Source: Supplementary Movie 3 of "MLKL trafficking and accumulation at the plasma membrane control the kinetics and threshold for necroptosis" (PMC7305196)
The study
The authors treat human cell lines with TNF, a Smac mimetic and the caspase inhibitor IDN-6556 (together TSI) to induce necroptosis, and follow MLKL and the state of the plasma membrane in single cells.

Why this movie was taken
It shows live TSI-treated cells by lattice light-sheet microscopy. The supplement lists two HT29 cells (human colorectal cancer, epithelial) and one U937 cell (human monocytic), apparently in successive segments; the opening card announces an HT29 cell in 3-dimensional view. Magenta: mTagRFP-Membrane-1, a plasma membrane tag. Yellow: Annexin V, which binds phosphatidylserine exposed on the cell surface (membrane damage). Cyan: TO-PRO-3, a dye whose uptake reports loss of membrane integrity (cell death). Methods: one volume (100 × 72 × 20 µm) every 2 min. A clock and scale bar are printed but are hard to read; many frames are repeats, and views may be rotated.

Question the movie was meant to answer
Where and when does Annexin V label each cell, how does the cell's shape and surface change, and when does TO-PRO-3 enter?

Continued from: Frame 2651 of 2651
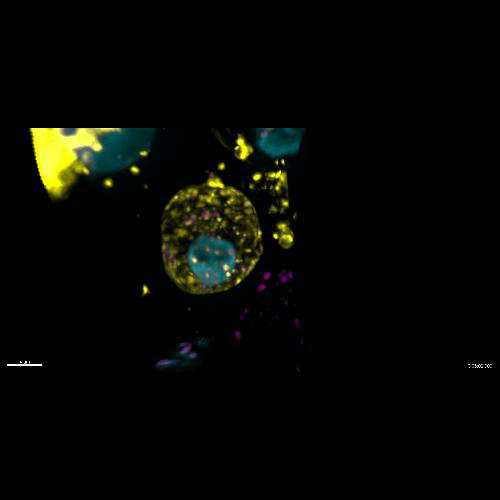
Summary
In TSI-treated cells, RIPK3-activated MLKL is known to damage the plasma membrane; these reporters show only the consequences. The U937 cell at 160 min is pear-shaped and folded, with weak Annexin V on its folds and a dark nucleus. By 170 min its process is gone and phosphatidylserine is exposed strongly; by 180 min it is a nearly smooth sphere. It swells slightly, to about 16 µm, by 190 min, probably as water follows ions in and folds flatten. TO-PRO-3 appears faintly at 200 min and builds through 220 min. The cell then shrinks to about 12.5 µm across by 350 min and 11 µm by 710 min, and persists as a porous, Annexin V-speckled shell to 1020 min. A neighbour fails abruptly between 210 and 220 min. HT29 cells follow the same order more slowly: puncta as they round up, a swollen Annexin V rim, then dye entry. The flat, clocked view of one, earlier in the file, puts Annexin V at 170–180 min, swelling from 22 to 26 µm between about 250 and 320 min, and dye entry with partial collapse between 320 and 330 min. Neighbours die asynchronously, and no corpse is visibly engulfed.

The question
The movie answers it largely. Annexin V precedes detectable TO-PRO-3 in HT29 (frames 1371–1486) and U937 (frames 1691–1711; in three dimensions, frames 2156–2378). HT29 labelling starts as discrete puncta; U937 labelling arises over many folds, without a wave from one pole. Cells round or balloon, folds flatten, and a smooth rim forms before the dye enters. Annexin V precedes dye by about 20–40 min in the U937 cell. It precedes dye by about 150 min in the HT29 cell and about 140 min in the other flat-view HT29 cell (frames 31–106). Three cells cannot show that the cell lines generally differ. The U937 three-dimensional view repeats the same death, since its shapes and neighbours match. Sizes in three-dimensional views are approximate. MLKL is unlabelled, so its role is inferred.

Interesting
1. Cells fail either by slow leakage with shape retained, as in the U937 cell and a ballooned HT29 cell, or by abrupt rupture with ragged Annexin V bands. This could reflect lesion size, repair or a rupture protein. In other work, NINJ1 is not required for necroptotic rupture, whereas loss of SIGLEC12 leaves human cells ballooned [PMC12779560]. I am fairly sure of the two outcomes, not the cause. Test: size-graded dextrans, SIGLEC12 loss, ESCRT-III depletion and osmoprotectants.

2. Cells swell before the dye enters, and the U937 cell loses its folds as it does so, so folded membrane may be a reserve that delays permeabilisation. The HT29 cell enlarges for over an hour before it ruptures. The flattening and swelling are clear; the protective role is a guess. Test: measure surface area and volume from the raw volumes, and alter folding with actin or ezrin perturbation while timing dye entry.

3. An Annexin V-positive bleb or vesicle forms before the U937 nucleus is clearly stained and stays attached to the corpse, and loose particles lie nearby, while touching ruffled cells remain largely Annexin V-negative. Damaged membrane may be shed incompletely, and corpses do not promptly kill neighbours. The attachment is clear as the view turns; its formation mechanism is unknown. Test: image tagged MLKL and CHMP4B, and add untreated macrophages to assess clearance.

